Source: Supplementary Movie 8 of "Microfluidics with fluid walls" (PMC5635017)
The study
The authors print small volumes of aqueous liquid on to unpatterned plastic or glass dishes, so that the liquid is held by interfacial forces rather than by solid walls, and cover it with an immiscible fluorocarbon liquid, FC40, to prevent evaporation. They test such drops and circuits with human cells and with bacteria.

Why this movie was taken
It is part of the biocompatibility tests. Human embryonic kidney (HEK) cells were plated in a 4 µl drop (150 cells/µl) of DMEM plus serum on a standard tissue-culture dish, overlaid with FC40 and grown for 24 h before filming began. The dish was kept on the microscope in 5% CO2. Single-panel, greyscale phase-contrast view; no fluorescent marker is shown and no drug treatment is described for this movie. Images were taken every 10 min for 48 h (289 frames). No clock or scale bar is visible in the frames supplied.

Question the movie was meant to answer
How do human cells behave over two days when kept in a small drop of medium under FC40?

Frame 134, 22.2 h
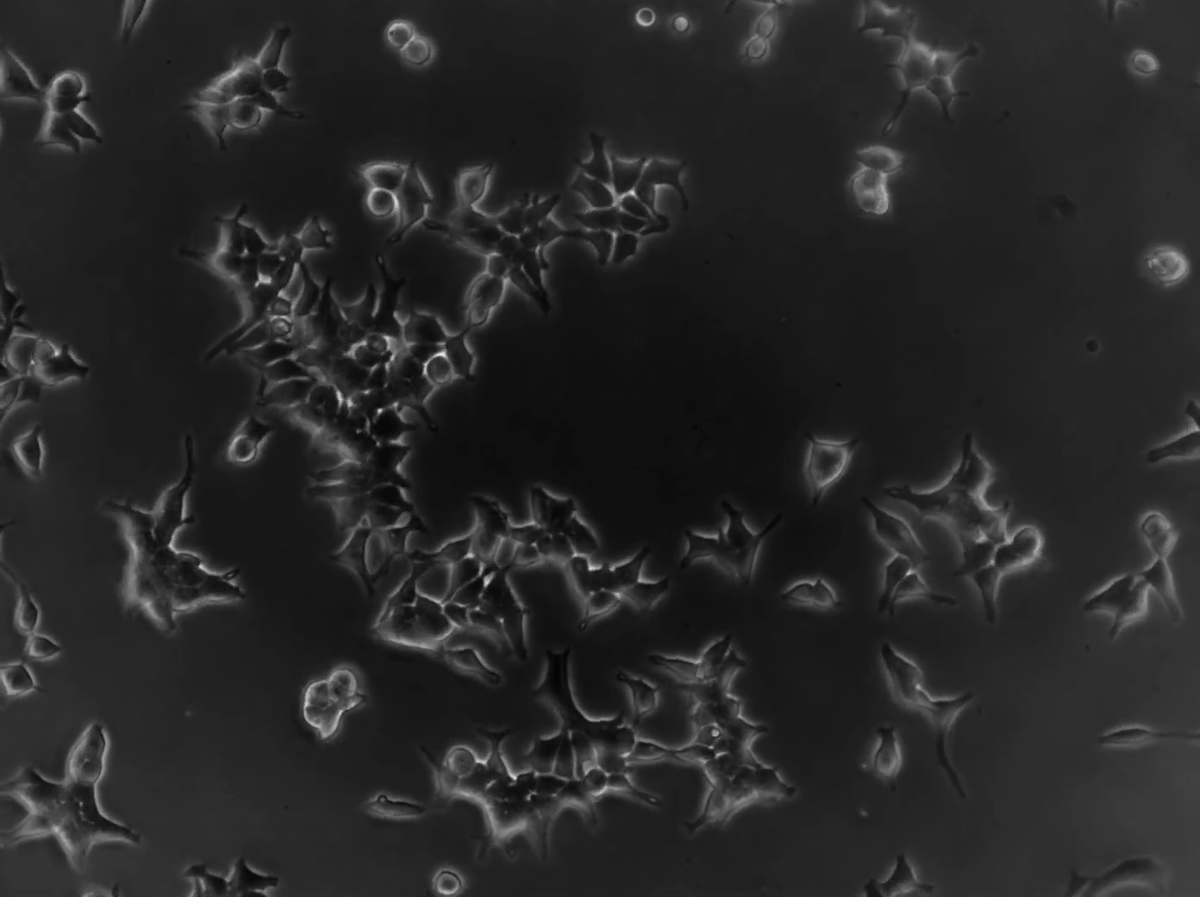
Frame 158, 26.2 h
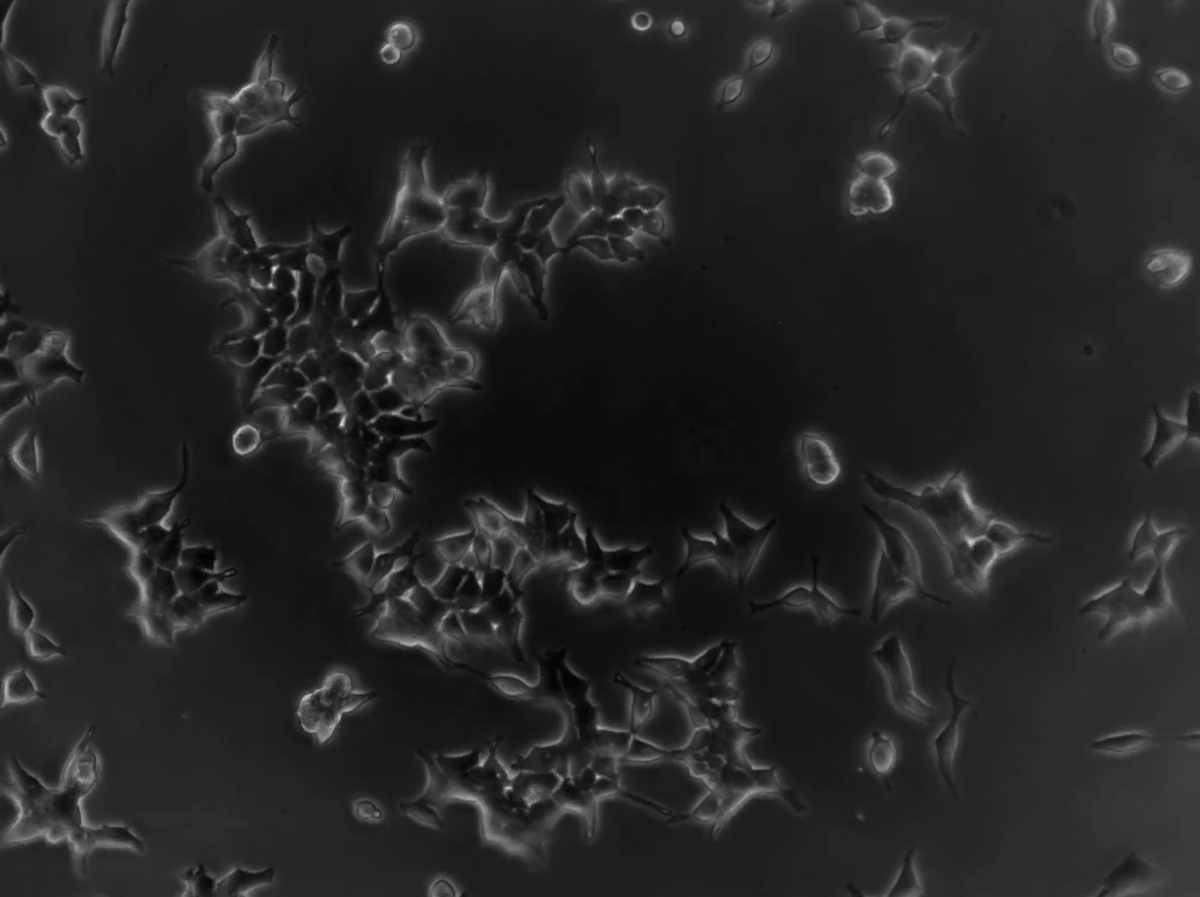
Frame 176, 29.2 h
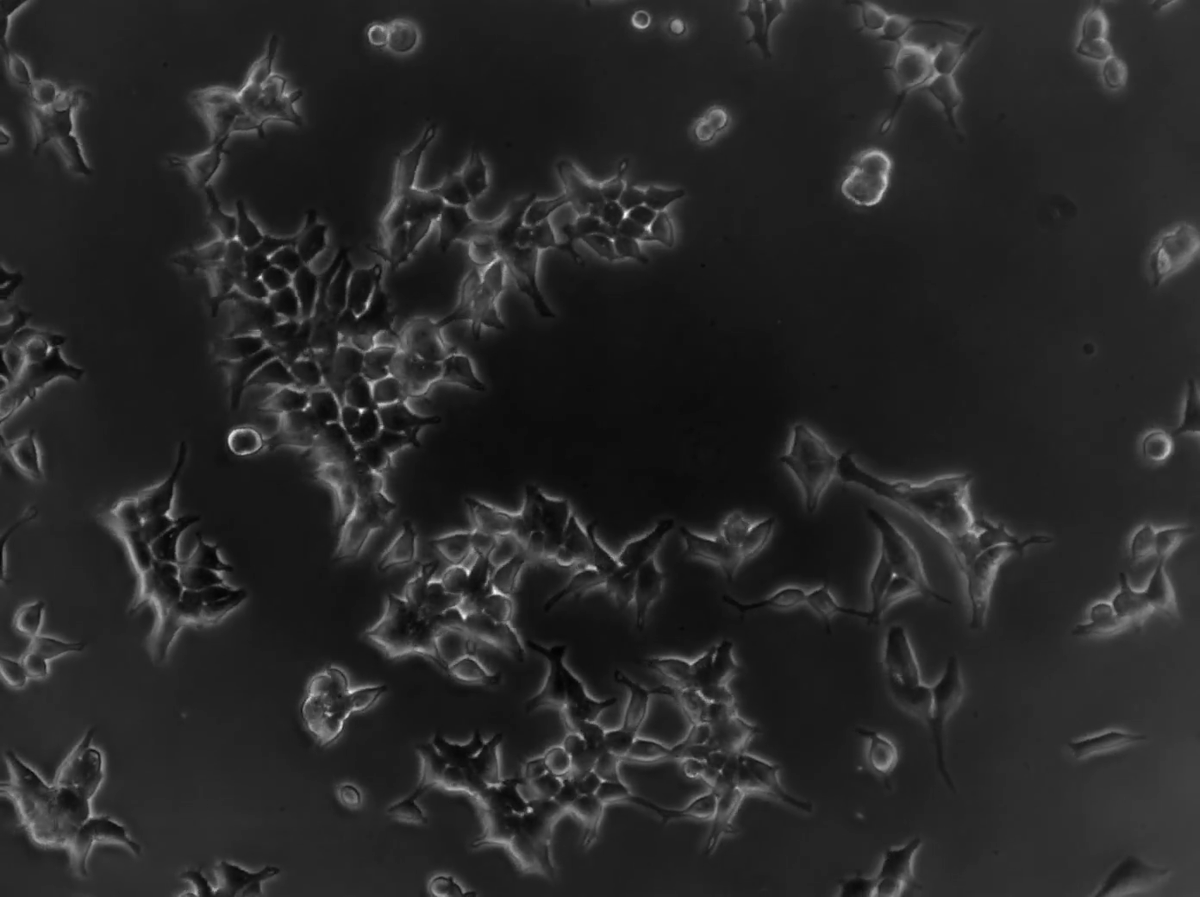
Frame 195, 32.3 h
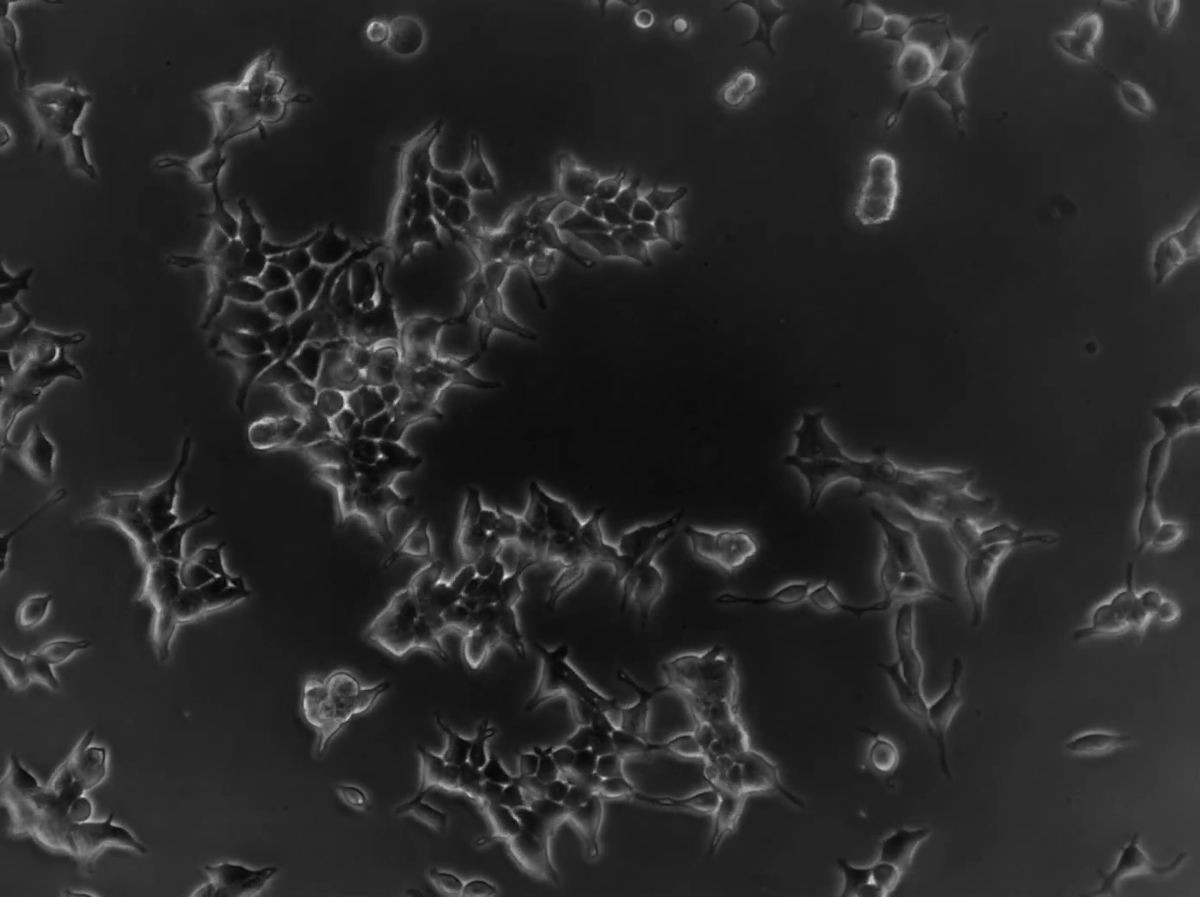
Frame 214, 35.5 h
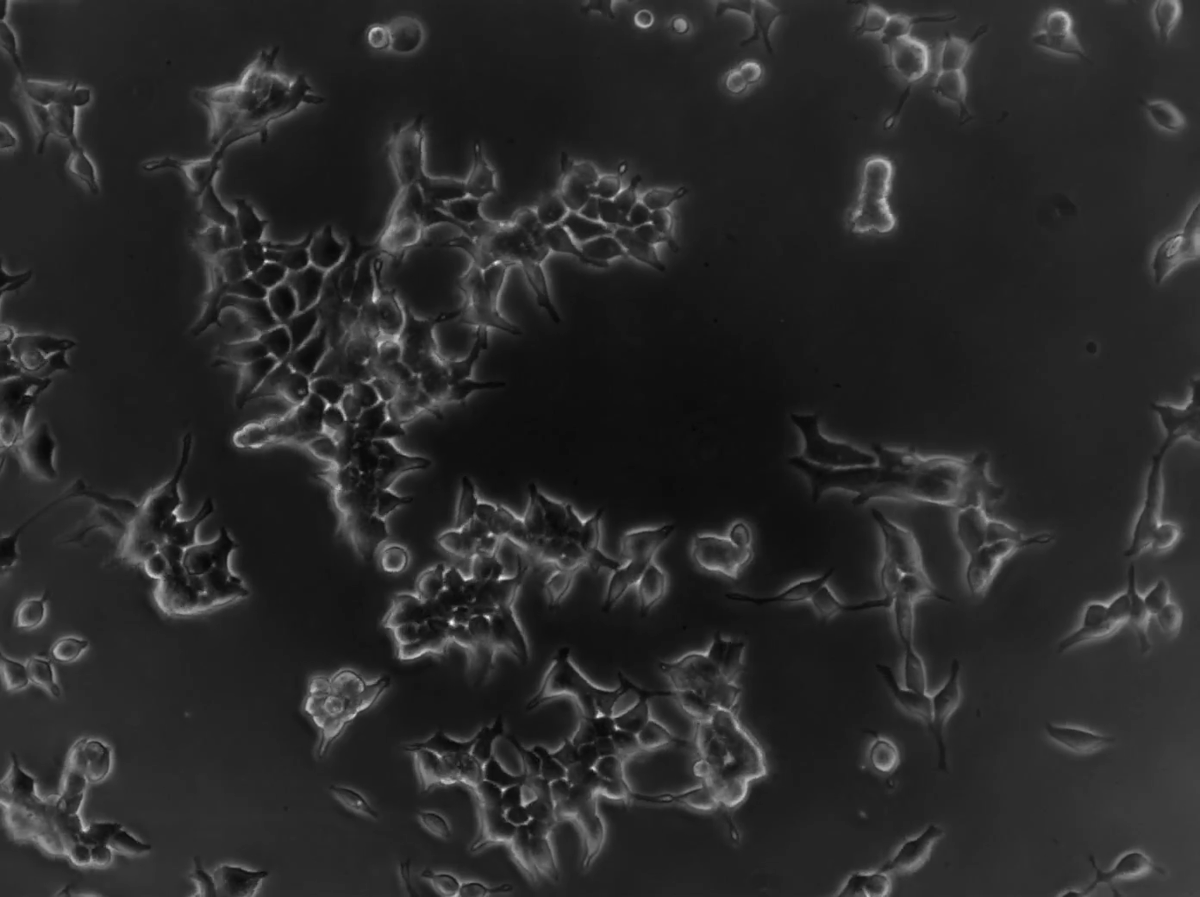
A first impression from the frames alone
Possible furrow regression followed by two lobes about nine hours later in what looks like one cell. Seen: the angular cell rounds by about 21.8 h, shows two lobes in one outline at 23.2 h, and is a single oval at 24.7 h. A bright round body occupies the same place from 26.0 h, grows a stalk at 30.2 h, is two-lobed again by 32.3 h and becomes a finger at 34 to 35.5 h. The notes describe an early pinching cell and a later persistent round body without linking them; their matching position suggests one lineage. Inference: cytokinesis may have failed, leaving a binucleate cell that stayed rounded and later divided or re-attached. Alternatively, the daughters may have overlapped vertically for hours and then slid apart.

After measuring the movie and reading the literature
Dividing cell's waist vanishes for eight hours
One human kidney cell pinched into two lobes, lost the visible waist within about 20 minutes and stayed a single rounded body for about eight hours, but phase contrast cannot show whether its division failed, and the later "second split" is most simply a neighbouring cell joining it.

The test that would decide this, counting nuclei, cannot be made in an unlabelled phase-contrast movie, and my septum-contrast measurement failed its control. What follows is about outlines in one cell.

When a human cell divides, its waist tightens into a furrow and the halves separate. If the furrow relaxes, one cell with two nuclei remains. The first reader suspected this in one HEK cell beside the upper island, and thought it split again nine hours later.

The first half is real as an outline change. The cell partly rounds at 21-23 h, blebs at frame 139, has two lobes at 140-142 and is a single oval soon after. Its axis ratio falls from 1.66 to about 1.2 within an hour. The two lobes cover 477 square pixels and the oval 488. The body can be followed in place for about eight hours.

Does this mean that division failed? Of seven other divisions, five visibly produced two cells. But two of those five passed through a stage with no visible septum, and two of the seven kept a single outline to the end of filming, one of them for about eight hours. That cell may be a second failed division, or may show that sister cells can pass for one. Either way, a long single outline is not unique to the target. Full stacking is unlikely: in a clump that collapsed to one ring the area fell from 822 to 442, and the target's did not fall. I put furrow regression at 45% and closely apposed daughters at 40%. The target differs from all seven in staying rounded and unspread.

The second half is mostly not supported. Before frame 194 a separate island compartment is already visible at the end of the stalk; it closes up against the round body and becomes the right-hand lobe. No mitotic sphere precedes this. A small third lobe on the body at 196-200 is unexplained and may be a re-emerging daughter.

The source paper says only that cells grow normally and prints the movie's start and end. The phenomenon is known in this cell line: Hek293 cells in spheroids pass anaphase, fail to separate, and give binucleate cells (PMC5438690). In suspension, other lines can lose their constriction, and unseparated daughters can look like one body (PMC3741384). A link to poor attachment here is untested. Nothing ties the event to the drop or FC40; there is no culture without them to compare. A nuclear and membrane label with z-stacks would settle it.

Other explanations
A. The bridge persisted or division was completed, and two small apposed daughters shared one halo: about 40%. For: (398,802) shows two lobes at 121-123, one outline at 125-126 and two cells by about 150; (462,200) hides its septum at about 156-163 and shows it again by about 164-175; (882,756) looks single for about 8 h, though that cell could itself be a failed division; the target looks two-lobed again from 196. Against: no septum recognised by eye for about 50 frames.
B. Full vertical stacking: about 5%. For: a clump of three bodies (822 px2, frame 42) becomes one ring of 442 px2 at 58 and later opens into two spread cells. Against: the target's area does not fall. One control only, and its third body's fate is unclear.
C. No mitosis (a stressed cell that contracted and blebbed, or two cells from the start): about 10%. For: the rounded body was small (349 px2 against 753 for a control mitotic sphere) with the flap still attached. Against: the lobes form where the sphere lay while the flap is still separately visible at 139-140.
D. For the late lobes, a true second division or budding: about 25%. Against: the right-hand compartment pre-exists and no mitotic sphere precedes it.

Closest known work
Nearest: PMC5438690 (opened at passages). In Hek293, HeLa and TSA/pc spheroids anaphase proceeds, daughters fail to separate, a unique round cell results and binucleate cells arise; H2A-GFP time-lapse in Hek293; 28.2% binucleate at the Hek293 spheroid surface, lower in 2D. Same: cell line, two lobes returning to one round cell. Different: spheroids and a nuclear label; here one cell in flat culture, unlabelled. Left as new: only the setting and the roughly 8 h rounded state of a single cell.
PMC3741384 (opened at passages): without adhesion, cytokinesis stalls; constriction may be lost giving binucleate cells, or division completes on re-attachment. It warns that in other lines unseparated daughters appose and look like one elongated structure. Different: GD25 cells in suspension.
PMC4891019 (opened at passages): cytokinesis regression in time-lapse, then abnormal mitoses. Different: chrysotile fibres, RPE-1 and LC-HK2 cells.
PMC10551030 (opened at passages): label-free dataset noting that cells partly overlap.
PMC6702736, PMC11090133 (abstracts only): regression in detached cells; late regression in human hepatocytes.

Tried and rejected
Threshold segmentation broke when the halo ring opened; a ridge tracer replaced it. That tracer locked on to one lobe in the control division at 153-156 and drifted in the clump at 54-55, so lobes were fitted separately. Septum contrast was run twice and is rejected as evidence: the first version missed a visible septum in the control, the second did not separate lobed from unlobed frames. Fixed-axis kymographs were not decisive because the body moves. A multi-radius ring search returned no output and was rerun at half resolution. Rejected: the body arriving from elsewhere; frame duplication or drift; complete stacking as the cause of the oval. My earlier claim that ordinary divisions hide the septum for only 1-2 h was withdrawn after (882,756).

